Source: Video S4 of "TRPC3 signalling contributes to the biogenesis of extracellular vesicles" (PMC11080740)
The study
The authors use a fluorescent reporter to study extracellular vesicle release in SKOV3 human ovarian cancer cells, and ask whether the plasma membrane calcium channel TRPC3 has any part in it.

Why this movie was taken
It is the example of a cell given 0.1 µM GSK1702934A, a selective TRPC3 agonist, filmed immediately after addition. Live TIRF microscopy, which shows only fluorescence close to the coverslip; one channel, one panel. Green is CD81-pHluorin, a vesicle-associated tetraspanin fused to a pH-sensitive GFP: quenched in acidic compartments, bright at neutral pH. Cells were washed at pH 5.5, then imaged at pH 7.4 and 37°C. 0.4 frames per second (one per 2.5 s) for 5 min, 121 frames. Scale bar 10 µm.

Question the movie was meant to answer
Do localized changes in CD81-pHluorin fluorescence occur at the cell surface in contact with the coverslip after the agonist, and if so how often, where and for how long?

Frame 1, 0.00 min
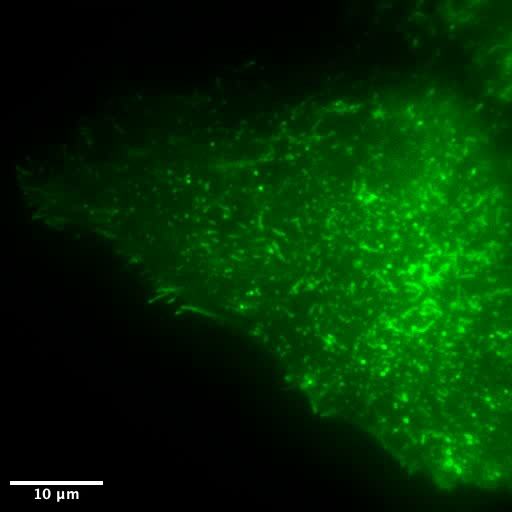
This SKOV3 ovarian cancer cell carries CD81 on its plasma membrane and, as is known from other cells, on vesicles inside its multivesicular endosomes. The pHluorin on such tetraspanin reporters normally faces the outside of the cell or the endosome lumen, so acidic endosomes stay dark. When one fuses with the plasma membrane, its lumen neutralises and the reporter should brighten abruptly at one spot, then fade as CD81 spreads and vesicles diffuse away, or persist if they stay trapped under the cell. TRPC3 admits calcium and sodium, and calcium can promote such fusion; the agonist, if this is the treated cell, tests whether opening the channel is enough.

At the start, CD81 is already abundant at neutral pH on the adherent surface. A diffuse membrane signal carries many puncta, short rods and curls, densest in the thicker body of the cell and sparser toward its tapered end, with a neighbouring cell close by. The puncta are probably tetraspanin-rich patches, endocytic or recycling carriers not yet acidified, or vesicles already released and stuck beneath the cell; the curls may be membrane folds or tubules. Fine spikes along the free edge look like filopodia or retraction fibres. A single frame cannot show fusion: only a sudden local brightening would suggest it.

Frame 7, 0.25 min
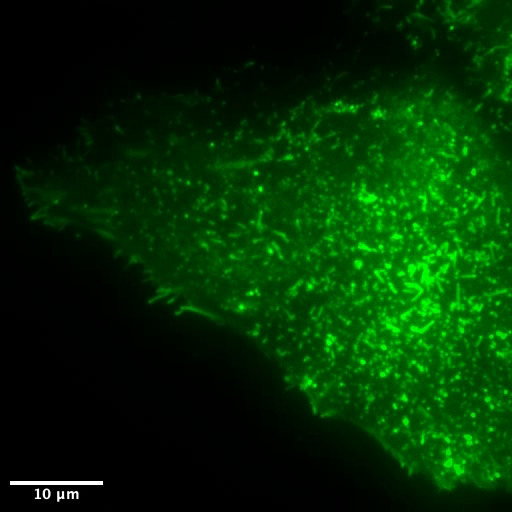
The cell holds its CD81 arrangement steady over these 15 seconds, with no convincing fusion burst. Puncta and rods blur, then sharpen together from about 7 seconds onward, in the neighbouring cell too, so this is almost certainly refocusing rather than mass neutralisation of endosomes or a calcium response. One rounded spot beside the dense central cluster stands out more strongly afterward, but it brightens with everything else and has a faint precursor, so it cannot be counted as release.

The sharper view corrects the first note: several apparent curls in the cell body are clusters of short, straight rods, about 1–3 µm long. Most stay in place, which suggests anchored membrane rather than roaming carriers. They may be microvilli or folds pressed against the glass, since CD81 is found on microvilli in other cells, or surface-connected tubules. The cell's edge and spikes barely move, so any channel opening has not yet visibly altered its attachment.

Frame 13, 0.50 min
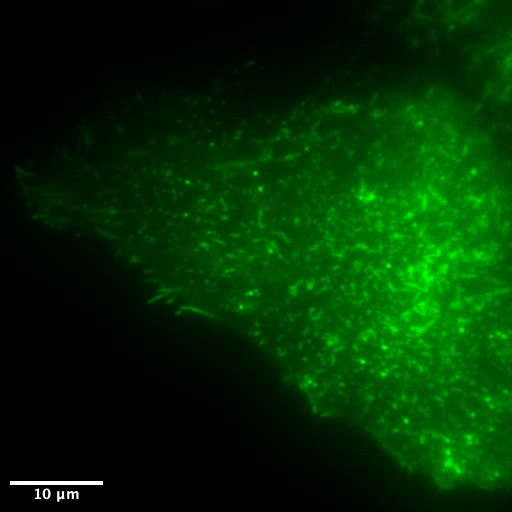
The cell again gives no convincing sign of endosome fusion. Until about 25 seconds its CD81 rods and puncta hold their positions, and no spot flashes and fades. The rounded spot beside the dense cluster persists as well, then dims along with everything around it, so its loss is not evidence of vesicle dispersal. The broad loss of detail in the last 5 seconds also affects the neighbouring cell and is almost certainly defocus, not re-acidification or mass internalisation of CD81.

The blur is uneven, which hints at how the membrane is layered. Edge spikes, many puncta in the tapered end and a few in the cell body stay fairly distinct, while most of the body's rods dissolve into haze. The persistent structures probably lie closest to the glass, with many rods slightly higher, although a tilted sample could contribute. This weakens my earlier suggestion that the rods are all pressed against the glass: some may be microvilli or folds on raised membrane. The cell outline remains steady, with no visible contraction or spreading.

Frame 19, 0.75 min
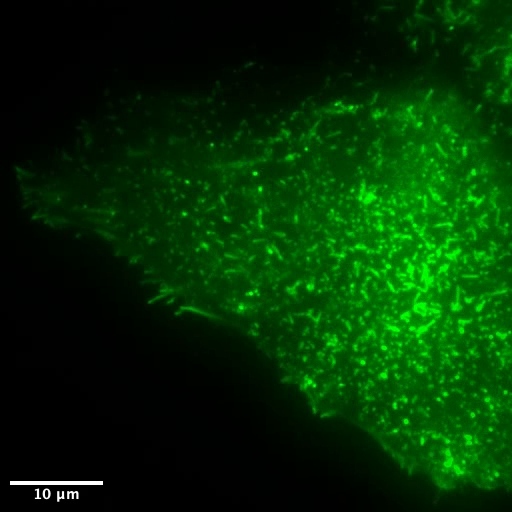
The cell recovers nearly all of its CD81 after a brief loss of focus, again without a convincing fusion burst, but some rods return in new positions. Detail is almost gone at about 32 seconds, then the rods, puncta and dense cluster sharpen within 5 seconds, in the neighbouring cell too. Such a recovery shows that CD81 was not lost to internalisation or re-acidification. Any flash lasting only those few seconds could have been missed.

Within the dense cluster, a V-shaped pair of rods has opened by 0.62 minutes and a thin curved rod now runs from it toward a rounder clump below. Both views compared were in good focus, so the protrusions themselves probably moved, as flexible microvilli or folds could. Most other rods keep their places, and the edge spikes hold.

The recovery also supports a layered membrane. With the body's rods crisp, some puncta that were compact in the blurred view, including ones near the free edge, look broader or faintly ring-like, as they would at another depth. Those rings are therefore not good evidence for swollen endosomes. Many rods are probably microvilli on raised or even upper membrane, if the illumination reaches beyond the contact zone.

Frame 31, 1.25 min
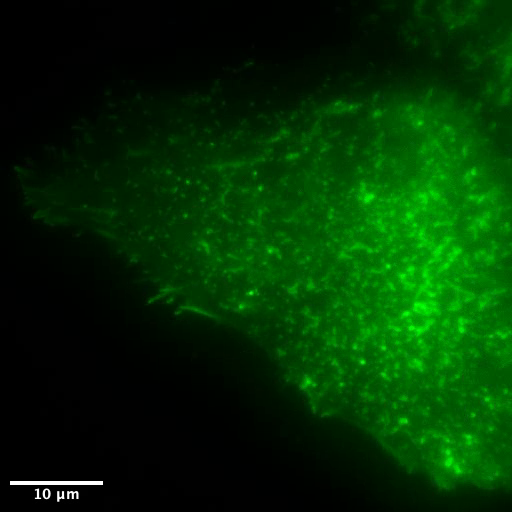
The cell now gives a strong candidate for endosome fusion. In the lower part of the thick body, about 3.5 µm inside the free margin, a bright CD81 patch appears within one frame at 0.83 minutes, touching a spot that was already there. That frame is blurred, but neighbouring puncta only broaden in it, and the patch stands out in sharp focus from 0.88 minutes, so refocusing cannot have made it. An acidic compartment fusing beside existing surface CD81 fits best; a vesicle landing or membrane folding there remain possible.

The patch loses less than a fifth of its signal by 1.17 minutes, before the next blur. Such slow fading suggests that its CD81 or vesicles stay trapped rather than disperse. In HeLa cells, CD63-pHluorin fusion signals last 107 seconds on average (PMC5839777), and in calcium-stimulated breast cancer cells fused endosomes stayed open for more than 10 minutes (PMC6080937). One event cannot be tied to TRPC3, and the study's untreated cell also shows abrupt spots.

Elsewhere the rods keep rearranging: by about 1.08 minutes a thin rod slants away from the top of an upright one near the dense cluster. The edge spikes stay put through both losses of focus, so the movement is local rather than a contraction.

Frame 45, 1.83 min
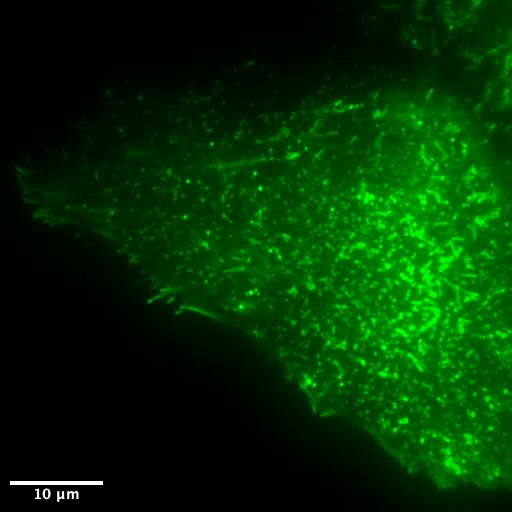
The cell shows no new convincing endosome fusion, while the patch that appeared at 0.83 minutes persists beside its older neighbour. CD81 detail is at its weakest near 1.29 and 1.58 minutes and sharpens by 1.83, in the neighbouring cell too. Most puncta emerge at sites already marked by blurred signal, so this is refocusing rather than a wave of neutralised endosomes. Small release events during the blur cannot be excluded.

The dense cluster, however, does change shape. A compact clump seen in focus until about 1.21 minutes, and still recognisable at 1.38, has become an open hook a few micrometres long by 1.67. Focus alone would not do this, because the earlier sharp views show no such curve. Bent microvilli, membrane ruffles or surface-connected tubules could all form it, and its appearance within about 20 seconds suits flexible protrusions.

Nearby puncta include small rings, which could be microvilli seen end-on or small membrane pits as well as vesicles. Edge spikes and body rods are now sharp together, so any height difference between them is probably small. The cell's outline and attachments hold, with no visible contraction or spreading.

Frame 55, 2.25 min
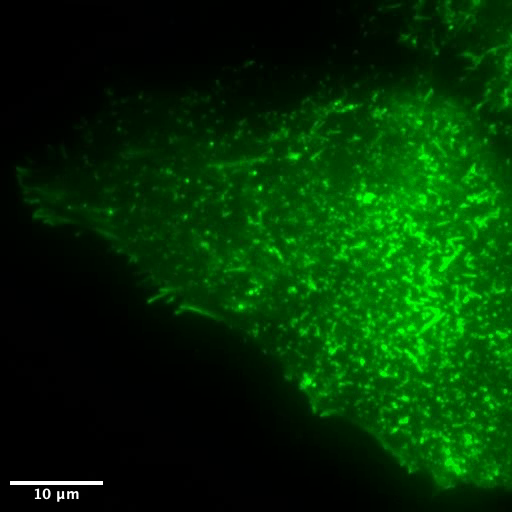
The cell keeps most of its CD81 in place while its surface protrusions or folds continue to rearrange. In the dense cluster, the hooked structure narrows into two nearly parallel arms, and a branched group of rods a few micrometres away becomes one thick, straight bar. Both changes are under way by about 2.04 minutes, before the strongest blur, and persist once detail returns, so defocus alone is an unlikely cause.

Flexible microvilli swinging and lying alongside one another could do this, driven by their actin cores or thermal motion; folding membrane or tubules remain possible. The rods may be fixed at the base yet mobile along their length. The study's untreated cell also reshuffles its rods and puncta over tens of seconds, so this needs no TRPC3 activity.

The compact patch above the cluster looks brighter at the end, but CD81 was already there, so this is more likely refocusing or clustering than endosome fusion. The cell's edge and spikes hold.

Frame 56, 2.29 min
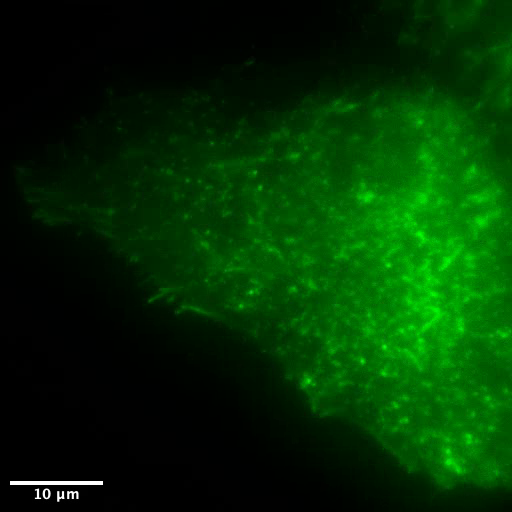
The cell shows no new surface event in these 2.5 seconds. CD81 detail collapses across this cell and its neighbour at once, while a strong diffuse signal remains, so this is another loss of focus. Internalising and re-acidifying this much CD81 so quickly is implausible, and endosome fusion would brighten single spots.

The two-armed structure in the dense cluster and the thick bar nearby both remain recognisable in their new positions, so that rearrangement has held so far.

Many neighbouring rods dissolve, but several puncta in the cell body stay compact, at sites already marked by CD81 before the blur, and spikes along part of the free edge stay fairly distinct. This again fits CD81 membrane at slightly different depths. The compact puncta may be patches or trapped vesicles near the glass, with many rods higher, but their persistence says nothing about when, or whether, they were released.

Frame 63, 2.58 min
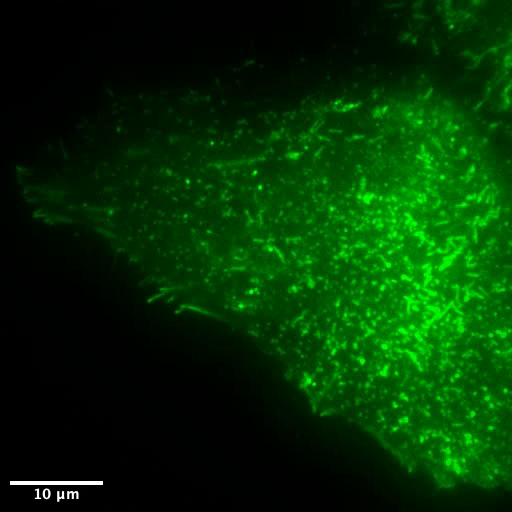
The cell continues to shift some of its surface protrusions, again without convincing endosome fusion. CD81 detail returns at 2.33 minutes, fades by 2.50 and sharpens again by 2.58, in the neighbouring cell too. The puncta that reappear match sites already marked by CD81, so the recovery is refocusing, not release. Short flashes during the blur could still be missed.

In the dense cluster, the two-armed structure now has a thin, straight rod running past the point where its arms meet, already visible at 2.54 minutes. The thick bar nearby persists, but a finer rod now angles off its upper end. This qualifies my earlier description of one bar: it is probably several protrusions lying together that can partly splay, although sharper focus may contribute. Such swinging and bundling suits flexible microvilli better than vesicles, which would not form straight rods.

Edge spikes and the tapered end hold, so the movement appears local and shows no sign of cell-wide contraction.

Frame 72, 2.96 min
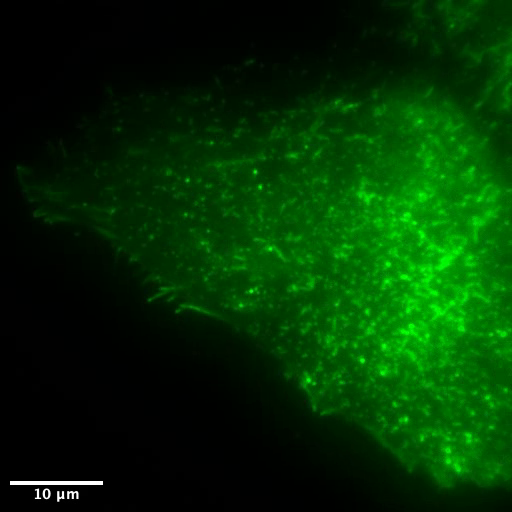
The cell keeps its CD81-bearing protrusions in place, and again no spot abruptly brightens and fades as a fusing endosome should. About 10 seconds of clear view, to 2.75 minutes, show the same two-armed structure in the dense cluster and the same diagonal bar nearby. Fine rods around the bar change their angles slightly, and it ends looking more like crossing rods. This is consistent with the flexible microvilli suggested earlier, but the crossing appears as detail is being lost, so I would not count it as a firm rearrangement.

From 2.83 minutes the body's rods soften into haze, in the neighbouring cell too, while edge spikes and a pair of puncta toward the tapered end stay crisp. That is defocus, not CD81 uptake. The pair was already present before the blur, so it probably marks patches or trapped vesicles near the glass rather than new release. The cell's outline and attachments remain steady.

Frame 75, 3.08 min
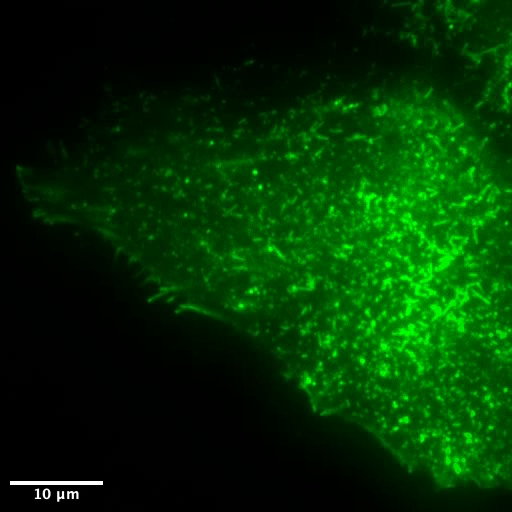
The cell shows no convincing endosome fusion as its CD81 detail returns over these 7.5 seconds. Most rods and puncta sharpen together between 2.96 and 3.00 minutes, and in the neighbouring cell too, so this is refocusing rather than neutralisation. A small ring-like group near the margin facing the neighbour stands out more by the end, but it sharpens along with the membrane around it and cannot be counted as release.

The clearer view helps with the crossing rods I left open: the diagonal bar persists with a finer rod angling off its upper end, much as at 2.58 minutes, and short rods crowd its lower end. The crossing was therefore probably blurred overlap, not a new rearrangement. The arms above the dense patch are joined by a short rod into a triangular outline, already hinted at in the blur. These shapes barely change from 3.00 minutes on, so the protrusions, probably microvilli, rest between their slow shifts. The cell's edge spikes hold.

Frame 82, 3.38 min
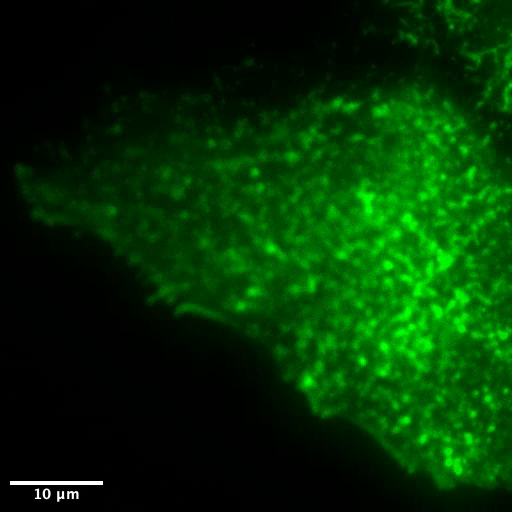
The cell keeps its CD81 in place through about 15 seconds of clear view, with no spot that convincingly brightens and fades as a fusing endosome should. Its protrusions shift modestly. By 3.25 minutes the short rods at the lower end of the diagonal bar have drawn into a more compact knot, and the finer rod at its upper end lies at a shallower angle. Both persist to 3.33 minutes in good focus, which supports flexible microvilli that swing and bundle; folds or tubules remain possible. The study's untreated cell rearranges similarly, so TRPC3 need not be involved.

At 3.38 minutes the detail collapses within one frame, which is defocus, not CD81 uptake. This time the neighbouring cell and puncta on that side of the cell stay sharper, while the tapered end and free-edge spikes smear. Such a side-to-side gradient points to tilt as well as layering, so my earlier height ranking of spikes, puncta and rods is less secure.

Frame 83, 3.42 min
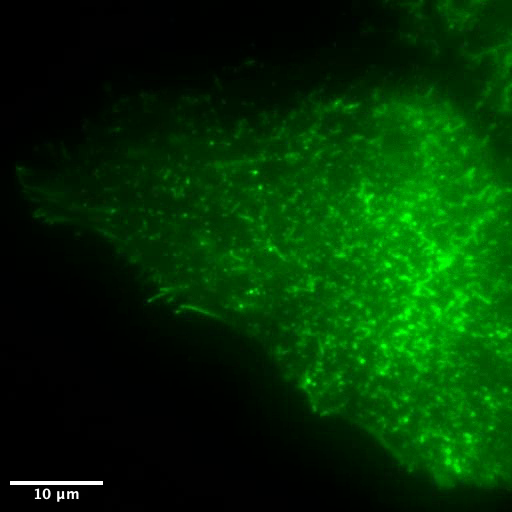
The cell shows no new surface event in these 2.5 seconds; its CD81 pattern comes back into focus, this time at the level of the tapered end. Edge spikes and many small puncta there sharpen at sites already marked in the blur, including the pair noted at 2.96 minutes, so none counts as endosome fusion. Fine parallel lines near the tip, probably retraction fibres or membrane drawn along adhesions, also become distinct again.

The neighbouring cell, sharper a moment ago, now blurs, and the thick body's rods sit in haze. Focus has therefore swung from one side of the field to the other, which fits tilt, a higher-lying neighbour, or both. The thin tapered end is probably pressed close to the glass, while much of the body's rod-bearing membrane is higher.

The diagonal bar and its compact knot remain, as does a small forked structure nearby, so the protrusions have not visibly rearranged.

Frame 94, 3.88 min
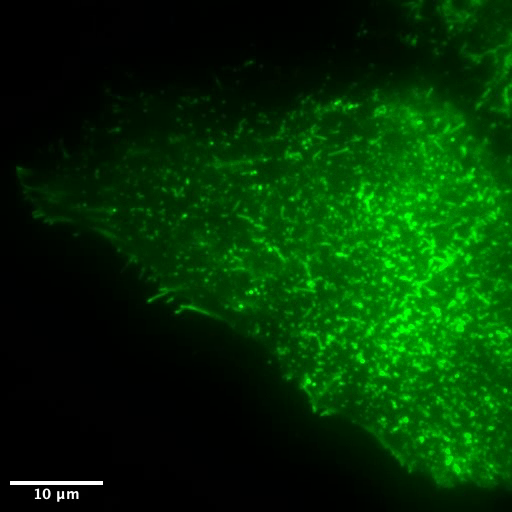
The cell gains two weak candidates for local CD81 delivery as its surface returns to clear view. Near the lower margin of the thick body, a compact spot stands out at 3.46 minutes where the sharp views up to 3.33 showed none, and it does not dim by 3.88. It emerges during refocusing, but it outlasts it. In the lower body, another spot roughly doubles or more in one frame at 3.79 minutes while focus is steady, and holds to 3.88. It sits where two rods converge, so rod tips meeting or a fold could explain it as well as fusion. Neither has yet faded, so neither is a clear release event. Most other rods and puncta sharpen at sites already marked in the blur, which is refocusing.

The dense patch now resolves into several short, crowded rods with slender arms above it, which supports a bundle of microvilli or folds over one large vesicle-filled compartment. Toward the tapered end, an upright rod becomes distinct above a bright knot by 3.67 minutes and persists. It may have swung into view, but refocusing could also reveal it.

Tapered end, body and neighbour are now all fairly sharp together, so my last note probably overstated their height differences. The edge spikes hold, with no visible contraction or spreading.

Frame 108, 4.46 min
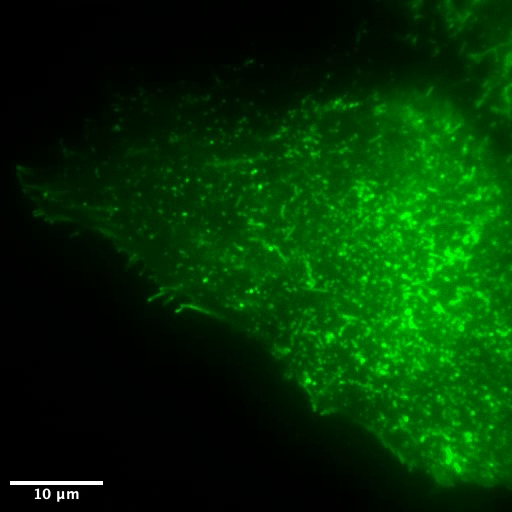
The cell now gives two clear candidates for release within 15 seconds. About 2.5 µm from the tip of the tapered end, a compact CD81 spot appears within one frame: nothing at 4.12 minutes, full brightness at 4.17, with focus at the tip hardly changed. It stays within about 0.1 µm and halves in roughly 15 seconds, though still visible at 4.46. At 4.42 minutes a second spot, where only faint CD81 lay before, jumps about fourfold in one frame, some 3 µm inside the free margin near the edge spikes, and has just begun to dim by 4.46.

An abrupt rise with slower decline fits acidic compartments fusing, their lumen neutralising, then CD81 or vesicles spreading away. The immobility of the tip spot argues against a drifting patch. Vesicles landing from the medium could still look similar. Two events cannot be tied to TRPC3, since the study's untreated cell shows comparable ones.

In the body, the triangular outline beside the dense patch collapses by 4.17 minutes, and the patch then loosens into separate clumps and a chain of rods. This persists through refocusing, so it supports a mobile bundle of microvilli or folds. The edge spikes hold.

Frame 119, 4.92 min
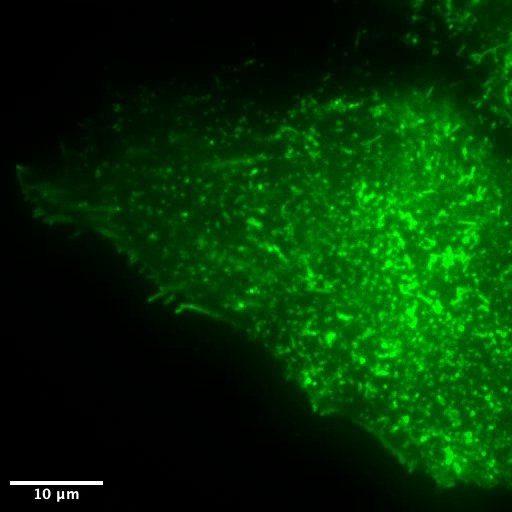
The cell lets its two recent CD81 spots fade, as released or spreading material would. The tip spot falls to about a fifth of its peak by 4.92 minutes, at least 45 seconds after it appeared, and much of that loss comes while the tip is in focus, so it is real dimming. The spot near the edge spikes halves about 10 seconds after its 4.42-minute onset and is also near a fifth by 4.92. Both are still just detectable.

Two weaker changes follow in the lower body. A faint short rod or spot brightens in one step at 4.67 minutes and stays bright. At 4.92 a compact spot appears near the lower margin, too late to follow. Either could be fusion, but a moving protrusion could also explain them.

The surface protrusions are still rearranging. One rod of a small forked group becomes a distinct diagonal rod by 4.67 minutes, and by 4.92 it reaches a compact CD81 spot that was already there. Beside it, the loosened chain partly draws back toward the dense patch. Loosening followed by regrouping fits flexible, actin-supported microvilli better than a compartment emptying its vesicles, though moving folds remain possible. The edge spikes hold, with no visible contraction.

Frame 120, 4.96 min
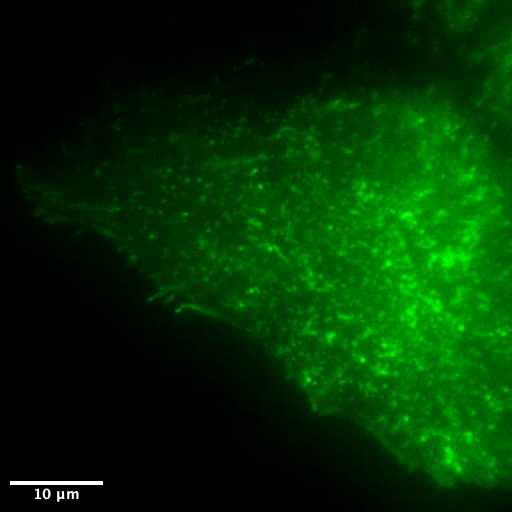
The cell shows no new surface event in these 2.5 seconds. CD81 detail dissolves across the cell body and even more in the neighbour, while a strong diffuse signal remains. That is defocus: endocytosis and re-acidification could not remove so much structure so quickly, and endosome fusion would brighten single spots. The dense patch with its side arms, and the diagonal rod reaching its compact spot, remain recognisable, so the recent rearrangement has held.

Edge spikes, fine lines near the tapered tip and many puncta behind it stay fairly distinct. A trace of the tip spot remains, as does a trace of the compact spot that appeared at 4.92 minutes near the lower margin, but this blur makes the strength of either unreliable.

Over nearly five minutes, this cell has given three strong candidates for fusion, at 0.83, 4.17 and 4.42 minutes, and a few weaker ones, alongside movement of what are probably microvilli or folds. Repeated defocus could have hidden others. The study's untreated cell shows both kinds of change, so neither can be attributed to TRPC3.

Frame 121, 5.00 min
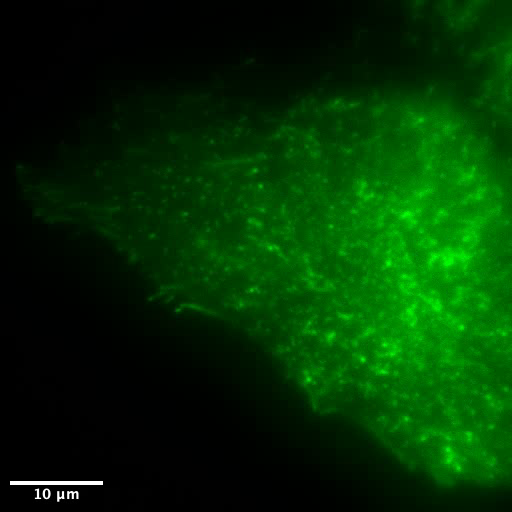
The cell shows no new surface event in the last 2.5 seconds. CD81 detail softens a little further, now including the fine lines at the tapered tip and the spikes along the margins, while the dense patch, the diagonal rod and its compact spot stay where they were. This is deeper defocus rather than retraction or CD81 uptake. Faint arcs among the body's rods look slightly more ring-like, but they lie on existing signal and are probably blurred overlap, not swollen endosomes.

With the tip blurred, the last trace of its spot is lost, so the end of that event cannot be timed, although its earlier fading in focus was real.

The diffuse CD81 signal remains strong to the end, so much of the reporter is still at neutral pH, almost certainly on the plasma membrane. That standing pool would hide small fusions, especially in the thick body, and all three strong candidates lay within about 4 µm of the free margin. Three in five minutes is therefore a count of what was detectable, not a release rate, and says nothing firm about TRPC3.

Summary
SKOV3 cells hold CD81 on the plasma membrane and, as known from other cells, in endosomes. Acidic endosomes keep the reporter dark, so fusion with the surface should light up one spot abruptly. TRPC3 admits calcium, which stimulates such fusion in some cancer cells (PMC6080937).

From 0.00 min this cell carried a large neutral CD81 pool as a diffuse membrane signal with puncta, rods and edge spikes. Focus drifted repeatedly (for example 0.54, 1.29, 2.29, 3.38 and 4.96–5.00 min), but the overall pattern returned, so mass release or uptake is unlikely. Rods in the body, probably microvilli or folds, rearranged throughout: a clump opened into a hook by 1.67 min, rods bundled from about 2.04, formed a compact knot by 3.25, loosened from about 4.17 and partly regrouped by 4.92. Three spots appeared abruptly: at 0.83 min in the lower body, at 4.17 near the tapered tip and at 4.42 near the edge spikes. The outline and attachments held to 5.00 min.

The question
Yes, localized changes occurred. Three rose within one 2.5-second frame and then dimmed, as fusion should, all within about 4 µm of the free margin. The 0.83 min patch kept more than four fifths of its signal by 1.17 min and faded over about three minutes. The 4.17 min spot halved in about 15 seconds and lasted at least 45; the 4.42 min spot halved in about 10 seconds and lasted at least 30. Weaker candidates (3.46, 3.79, 4.67 and 4.92 min) could be moving protrusions. Vesicle landing could mimic any of them. Three is a minimum, since defocus and bright surface CD81 hide events. The study's other three movies show different cells, so this is probably the agonist-treated one. The untreated movie shows at least six equally abrupt spots, so this cell gives no sign of an increase; with one cell per condition, a TRPC3 effect is neither shown nor excluded.

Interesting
1. The abrupt spots fade at very different rates, from about 10 seconds to minutes. Fast ones may disperse into membrane or medium, and the slow one may be trapped vesicles or an endosome that stays open. I am confident of the onsets, moderately so of fusion. A brief acid pulse, a second marker for endosome contents and correlative electron microscopy would test it.

2. CD81-bearing rods rearrange while the cell's outline holds (compare 0.38, 1.83 and 3.88 min), and rods and puncta also reshuffle in the untreated cell. They may be microvilli that swing and bundle, and membrane protrusions can shed vesicles in other cells (PMC8448080). I am confident of movement, moderately so of microvilli. Co-imaging F-actin and ezrin, and inhibiting actin, would test it.

3. Two puncta behind the tapered end persist near the same sites from 0.00 to 5.00 min. They could be tetraspanin patches, adhesion-linked membrane or vesicles trapped beneath the cell. Persistence is fairly secure, identity is not. Photobleaching tests exchange with surrounding membrane, and integrin co-labelling tests adhesion.

